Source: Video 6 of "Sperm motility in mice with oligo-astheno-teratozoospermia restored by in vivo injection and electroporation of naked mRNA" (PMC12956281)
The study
The authors inject naked mRNA into the seminiferous tubules of living adult male mice through the rete testis, apply electric pulses to the testis, and test what this does in Armc2 knockout males, a model of infertility in which untreated males are known to make immotile sperm with short, thick or coiled flagella.

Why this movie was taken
It belongs to a set of computer-assisted sperm analysis (CASA) recordings of wild-type, untreated knockout and treated knockout samples. Here the sample is from the cauda epididymis of an Armc2 knockout male after Armc2-mRNA injection and electroporation. Videos 5 and 6 share one caption (days 21 and 35, respectively), so this is probably day 35. The image is greyscale without fluorescent markers; cells appear bright on a dark ground. Samples were kept at 37°C in an 80 µm deep chamber; CASA acquisition was set to 60 Hz, 30 frames. The Hamilton Thorne logo is the instrument maker's. First and last frames look different in field and apparent magnification, so the file may join several clips. No clock or scale bar; playback speed unknown.

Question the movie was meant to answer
What do the sperm cells in this treated sample look like, and do any of them move, and how?

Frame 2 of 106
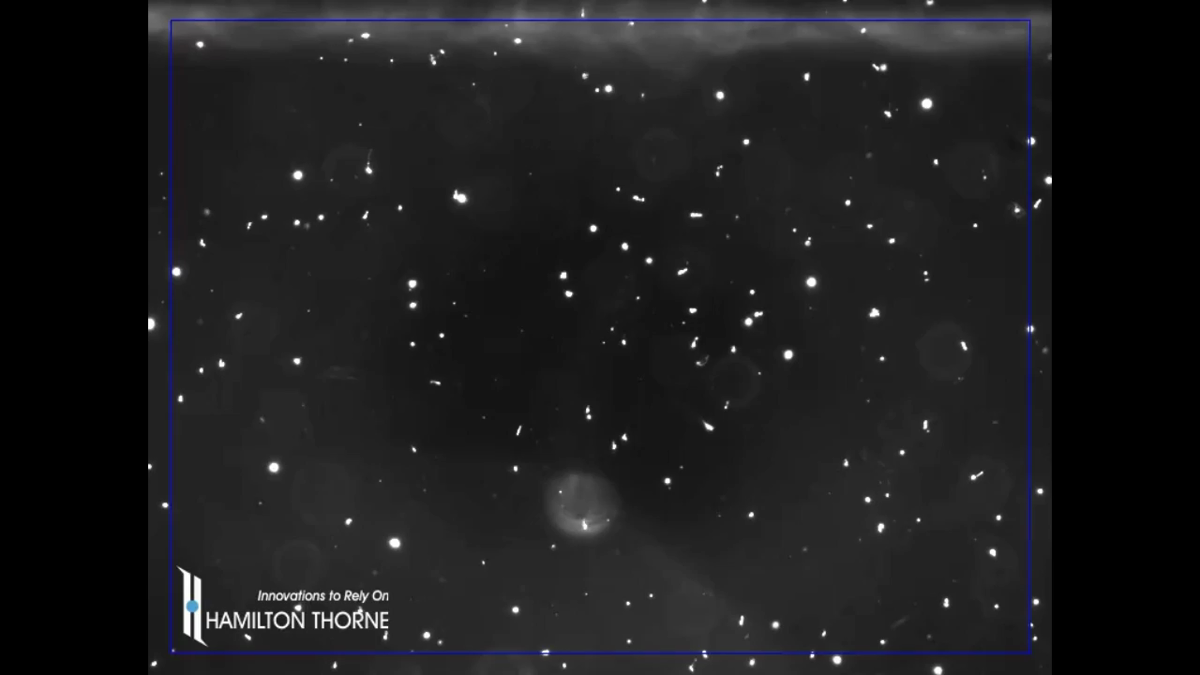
The cells here come from the cauda epididymis, where mouse sperm are stored after leaving the testis and become able to swim once released. A normal sperm pairs a hook-shaped head with a flagellum of about 100 µm or more, whose axoneme converts ATP into bending through dynein motors on its microtubule doublets. ARMC2 is known from other work to be needed to build that axoneme, including its central apparatus, so knockout sperm have short, thick or coiled tails and cannot swim. Because spermatids build the flagellum in the testis, the injected mRNA has to produce ARMC2 in germ cells there. If this is day 35, these sperm, allowing for epididymal transit, were probably spermatocytes at injection. The test is whether any cell now has a long, beating tail.

In this frame, the population looks sparse and mixed. Most bodies are compact dots or short rods without a resolvable tail; a few bear a short extension, and one is curved into a hook, suggesting a bent or coiled flagellum. That fits persisting knockout defects, although thin tails may be lost at this magnification. The rounder bodies could be immature germ cells, detached heads or cytoplasmic debris. Motility cannot be judged from a single frame.

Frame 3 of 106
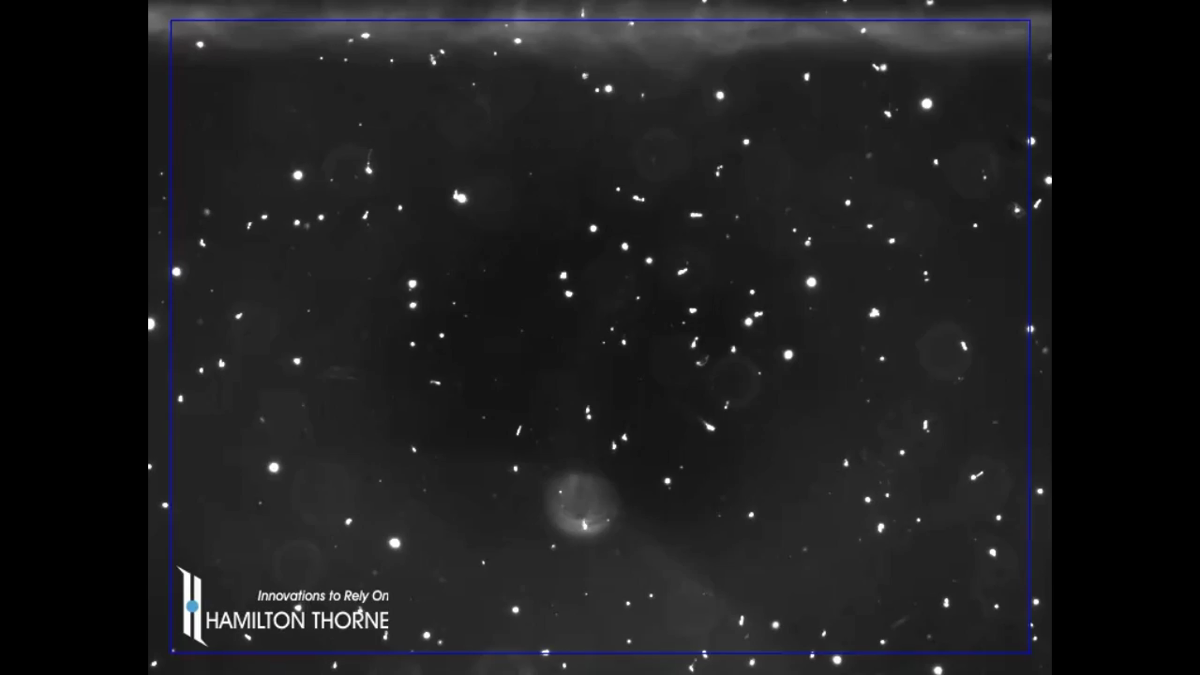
Nearly all the cells hold position and orientation, including the hooked cell and the one with a short, rigid-looking extension, so there is no sign of bulk flow carrying the sample. The possible exception is one elongated cell near the middle of the field, to the right of the large out-of-focus round body. Its bright head end barely shifts, while the extension behind it now looks longer and fainter. This could be a flagellum bending or sweeping into view, which would need working dynein-driven sliding on an axoneme, but a slight tilt or compression could look the same, and one change is not a beat.

The stillness of the others is weak evidence. If these are consecutive 60 Hz frames, about 17 ms has passed, a fraction of a typical mouse sperm beat cycle and time for a swimmer to advance only a few micrometres. Repeated, reversing bends or net travel in this cell would settle it.

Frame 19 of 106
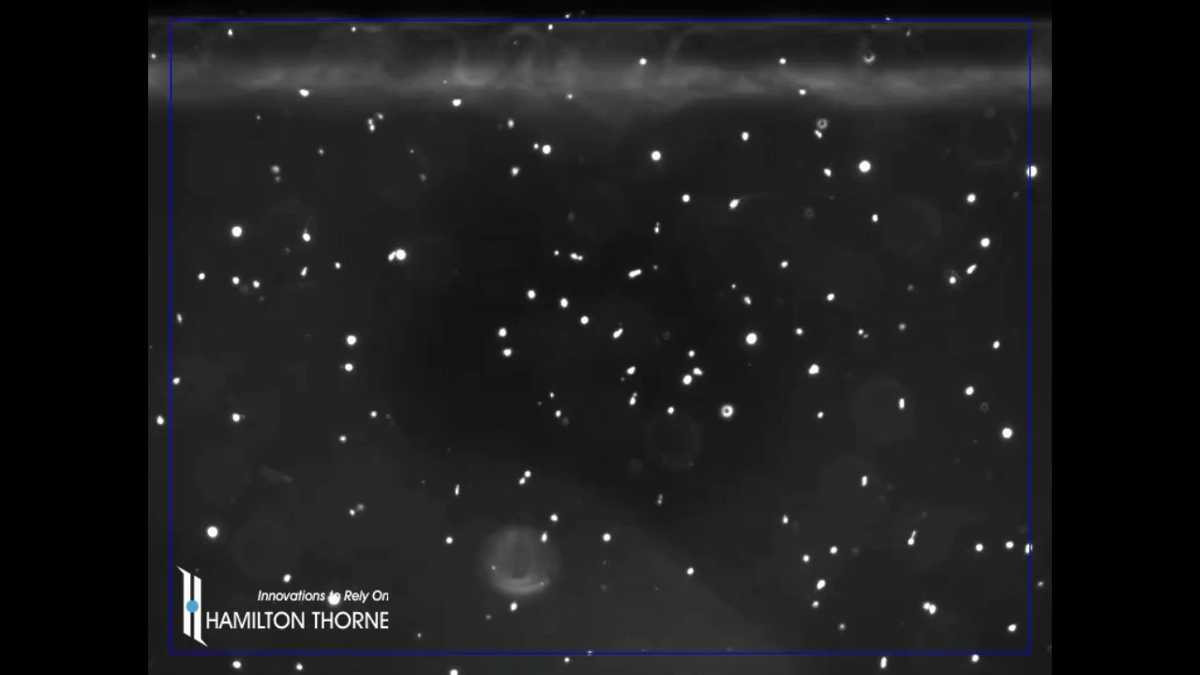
One sperm is swimming while its neighbours stay inert. Before the whole field jumps, the elongated cell to the right of the large round body advances bright end first by about nine-tenths of a head length, while the cells beside it hold their places. Its head also rocks: it tips steeply, returns toward level and tips again, repeating this about every four to six frames, as the faint extension behind it shifts. That repetition is the beat I was waiting for, so dynein-driven sliding in a flagellum explains the motion and the tilt or compression I considered earlier does not. Most of the tail itself is too faint to follow, and one head length over this stretch is modest progress.

The later jump is not swimming: cells, the large body and the chamber edge shift together at nearly unchanged scale, so the stage or the clip changed within the same neighbourhood, along with focus. Afterwards I cannot pick out the swimmer: the dim, two-lobed cell near its expected place looks different, and some inert cells are displaced too.

Most cells keep their relative arrangement, consistent with persistent axonemal failure. One cell with a thin, tail-like extension appears in the upper central field among recognizable neighbours. It may have swum in or come into focus; its tail alone does not prove restored ARMC2.

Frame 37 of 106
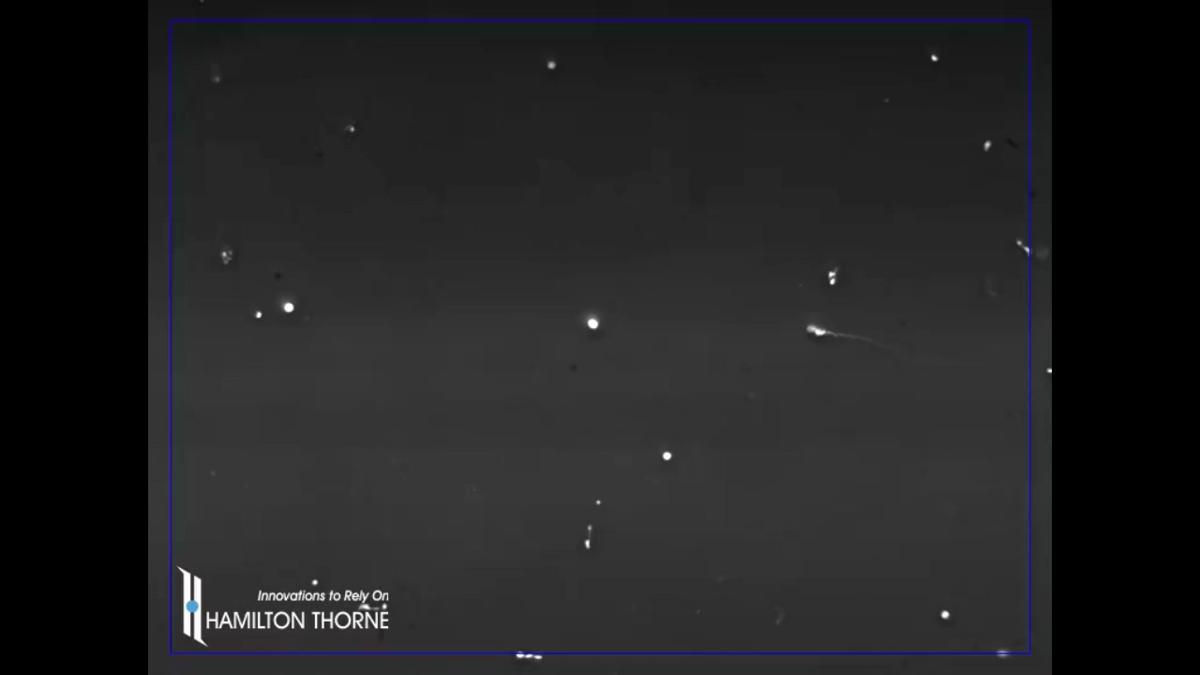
At least one sperm in this second stretch is swimming too. The tailed cell in the upper central field advances head first by nearly two head lengths while its neighbours hold still, ruling out drift and resolving my earlier doubt about focus. Its head rocks between a steep tilt and nearly level, repeating the swing about three times at four to five frames each, and its trailing flagellum changes angle and curvature with it, as expected if dynein-driven sliding is bending a working axoneme in a sustained rhythm. ARMC2 made from the injected mRNA is the probable explanation, though the movie does not show the protein. More than a hundred surrounding bodies stay inert, so rescue looks confined to few cells, perhaps because few germ cells received or translated enough mRNA.

The final frame is a different, apparently more magnified field. One cell there has an elongated head and a long, thin, gently curved flagellum, unlike the short or coiled knockout tails; its neighbours are mostly compact, one with a short extension. I cannot identify it as the same swimmer, nor judge its motility yet.

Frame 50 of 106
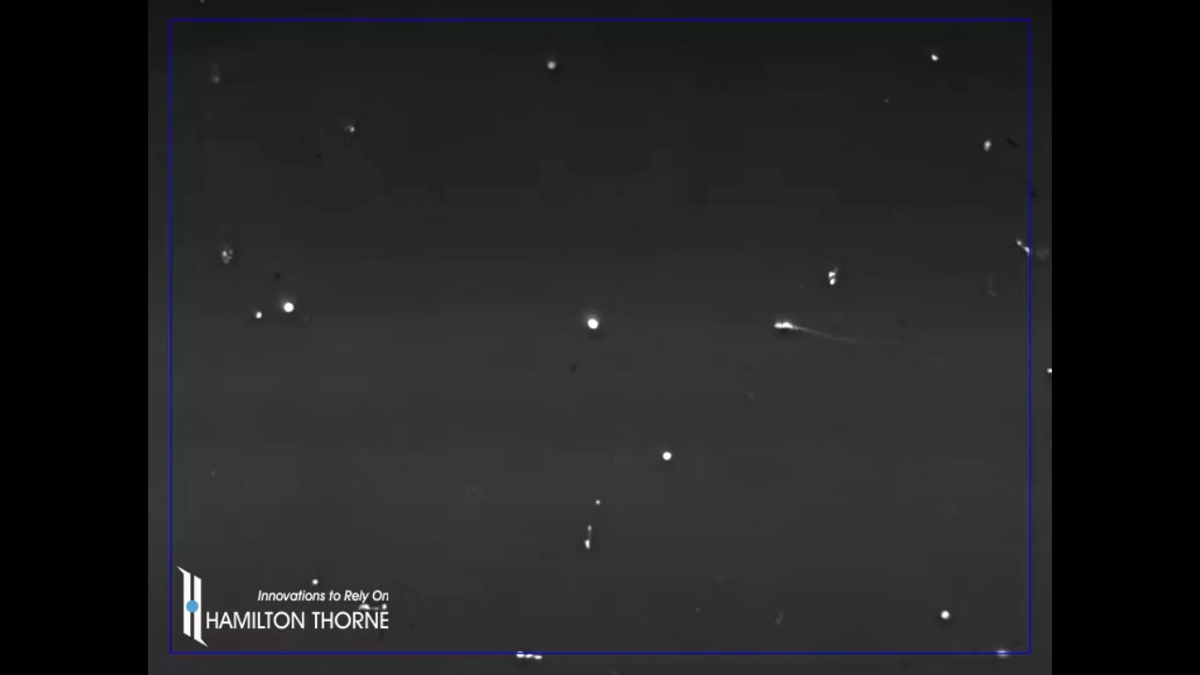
The long-tailed sperm I could not judge before is swimming progressively. It travels head first along a nearly straight path, covering about one and three-quarter head lengths at an even pace, while every neighbour stays put, so flow or stage movement cannot explain it. Its head swings to one side, returns through level and tips slightly the other way, repeating this roughly every four to five frames, and the curvature of the flagellum behind the neck reverses with each swing. This is a sustained alternating beat. Dynein sliding must therefore be switching between sides of an axoneme intact enough to pass bends down the tail. The shallow bends and straight course resemble the activated motility of other mouse sperm rather than the deep, asymmetric whipping of hyperactivation.

Untreated knockout sperm are known to be immotile, so ARMC2 translated from the injected mRNA during flagellum assembly is the likely cause. The compact, inert neighbours suggest that rescue reached few germ cells, though some may not be sperm.

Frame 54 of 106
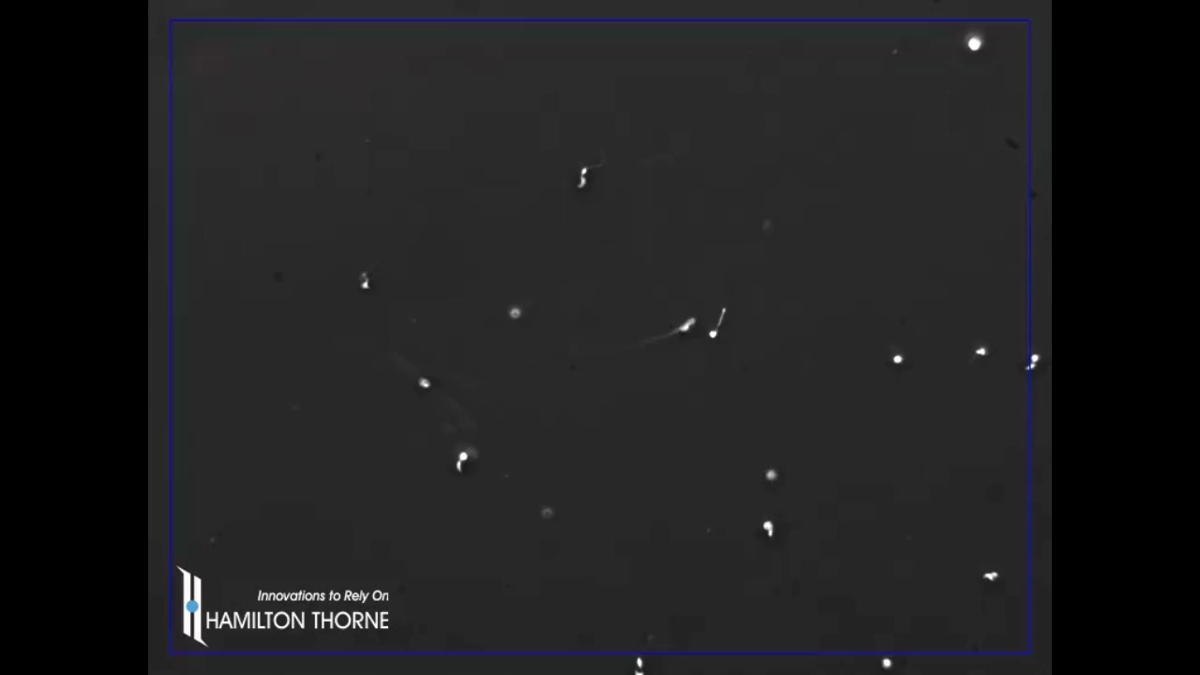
The swimming sperm keeps progressing until its clip ends: it gains about another half head length while its neighbours stay fixed. Its head goes from level to a steep tilt and then starts back, as the flagellum behind the neck curves the other way. The swing matches the earlier ones in size and timing and supports sustained dynein-driven beating.

The next field holds different cells, so none of their displacement is motion. One sperm near the centre has an elongated head and a long, thin, gently curved flagellum fading behind it. If this is a different individual, more than one germ cell built a long tail in this sample, probably using ARMC2 from the injected mRNA, but shape alone does not prove a working axoneme.

Beside it, a cell with a short, straight, rod-like tail, and others that are hooked or S-shaped, resemble the knockout defects. This mixture fits rescue that varies from cell to cell. Whether the long-tailed sperm swims, and whether its short-tailed neighbour stays inert, needs later frames.

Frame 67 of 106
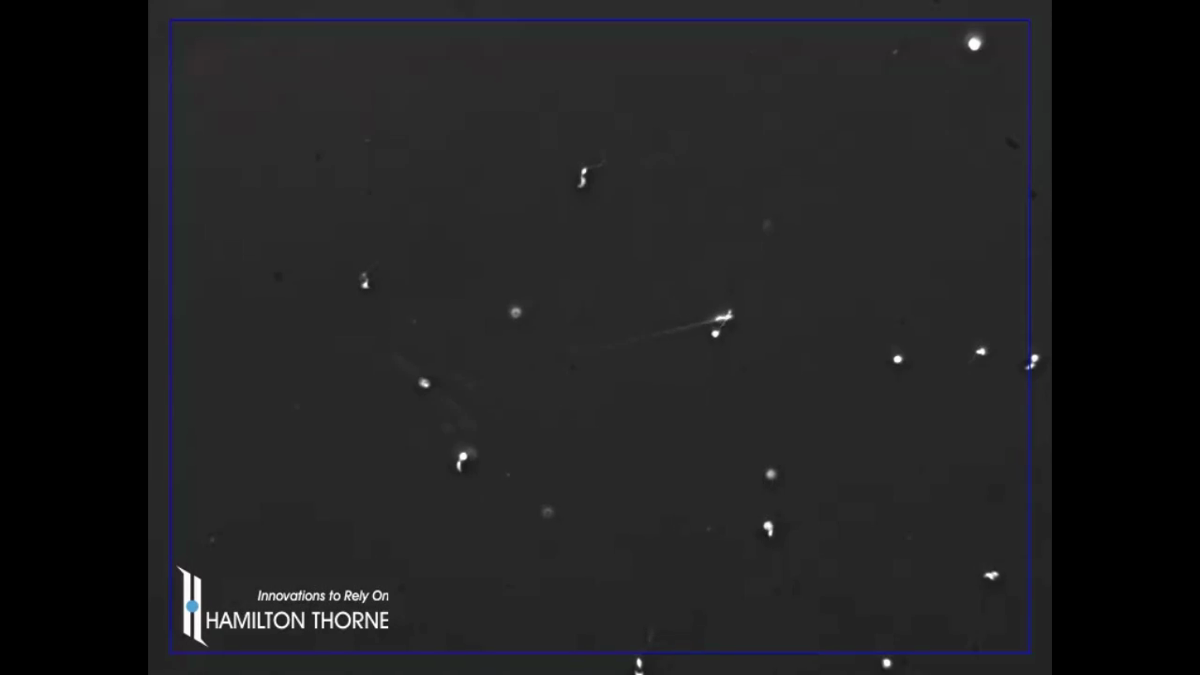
The second long-tailed sperm is swimming too, answering my question about this field. It goes through about three beat cycles: its head swings from tilted up through level or tilted down and back up, roughly every four to five frames, while the flagellum reverses its curve, most clearly when it forms an arch behind the neck and then straightens. Dynein sliding is therefore probably switching between sides of a working axoneme. The beat carries the cell about two head lengths at a fairly even pace, with distant neighbours fixed.

If it is a different cell from the earlier swimmer, more than one germ cell gained motility, probably through ARMC2 translated from the injected mRNA.

The short-tailed cell beside it shows no beat of its own. It holds nearly still until the swimmer reaches it, then its rod tips slightly in the direction of travel, probably pushed by contact or by moving fluid. The swimmer has not visibly slowed by then, so the two may only be brushing or overlapping in the deep chamber.

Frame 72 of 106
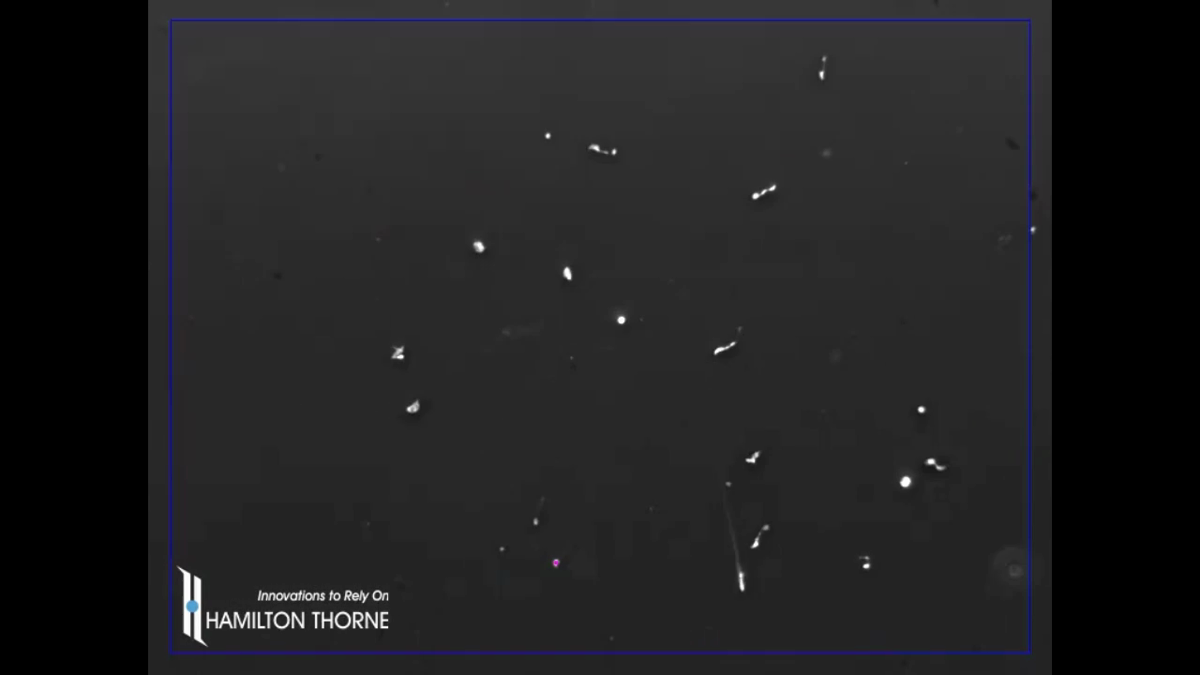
Before its clip ends, the swimming sperm slides past the short-tailed cell and pushes it aside. It gains nearly another half head length while its head swings from tilted up back to level. The short rod is turned by about twenty degrees in the swimmer's direction compared with its angle at first contact, and its base has shifted a little the same way. The short-tailed cell shows no beat of its own, so this is passive movement, caused by touch or by fluid the swimmer drags along; the swimmer is not stopped by it.

The new field holds different cells, so nothing that differs from the last one counts as swimming. The cells here show the spread of flagellar assembly clearly. Many sperm carry a short, stubby or kinked tail, several with a knob at its far end, possibly a coiled tip or retained cytoplasm; others look folded into a compact body. These resemble the known *Armc2* knockout defects, so most germ cells probably still lacked enough ARMC2 while building the axoneme.

One sperm low in the field differs: its slender head leads into a thin, nearly straight flagellum about five head lengths long. The tail looks shorter than the last swimmer's, though part may be out of focus, and the small spot at its end could be a curled tip or an unrelated particle. It probably assembled a longer axoneme, but whether that axoneme beats needs later frames.

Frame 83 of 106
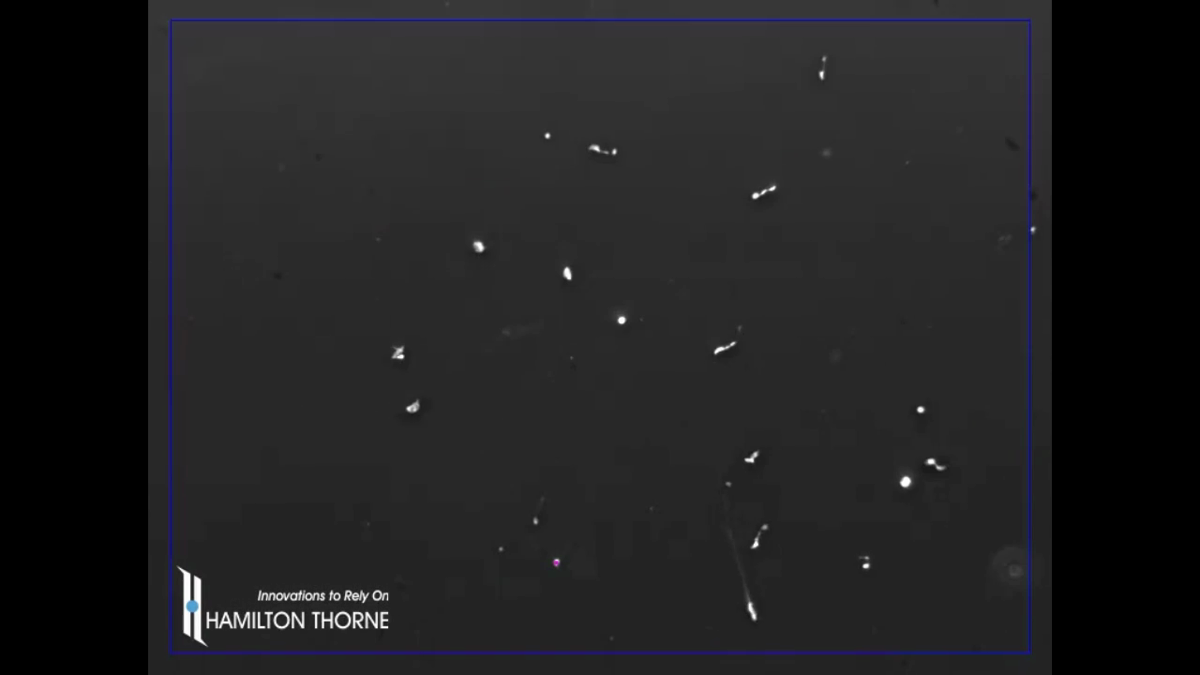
The long-tailed sperm does have a beating axoneme, which answers my question about this field. It swims head first by nearly two head lengths while the stubby and folded cells, including a kinked one close beside its tail, stay put, so neither flow nor stage movement carries it.

Its head swings to one side and then the other, twice over, taking about six frames per cycle. Meanwhile the flagellum goes from nearly straight to a broad arc, to the opposite arc, back again, then to an S shape as a new bend of opposite curvature forms behind the neck, and then straightens. That is what dynein sliding would produce if it switches sides of the axoneme and bends travel tailward from the neck.

The spot at the tail end stays behind as the sperm leaves, so it is a separate particle, not a curled tip. The neighbours' inertia fits unrescued *Armc2* knockout flagella. ARMC2 from the injected mRNA probably explains the exception, though this clip has no untreated control.

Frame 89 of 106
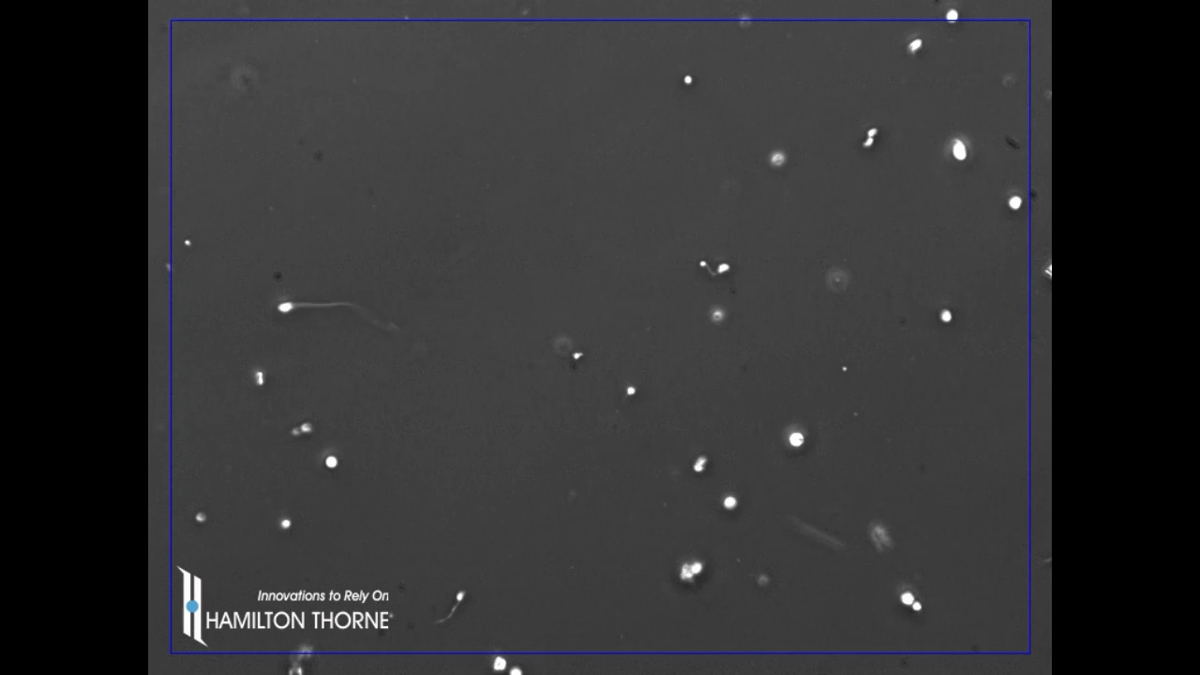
The swimming sperm keeps its propulsion going to the end of its clip. It gains about another half head length, and its head swings from one side across to the other and part of the way back, while the kinked cell beside it and the particle it left behind stay fixed. That is close to one more cycle of dynein-driven bending, at about the earlier rhythm.

The next field holds different cells. One sperm carries a long, thin flagellum of roughly seven visible head lengths, straight behind the neck and then bent about halfway along before it fades out of focus. Such a bend could be a wave travelling tailward or a fixed kink, so beating needs later frames. A second sperm, low in the field, has a shorter, thin, curved tail.

Most other cells are round, paired or folded, one with a kinked, knob-ended tail. Some are probably unrescued *Armc2* knockout sperm, but the round ones could be immature germ cells. Long-tailed sperm thus remain a minority here too.

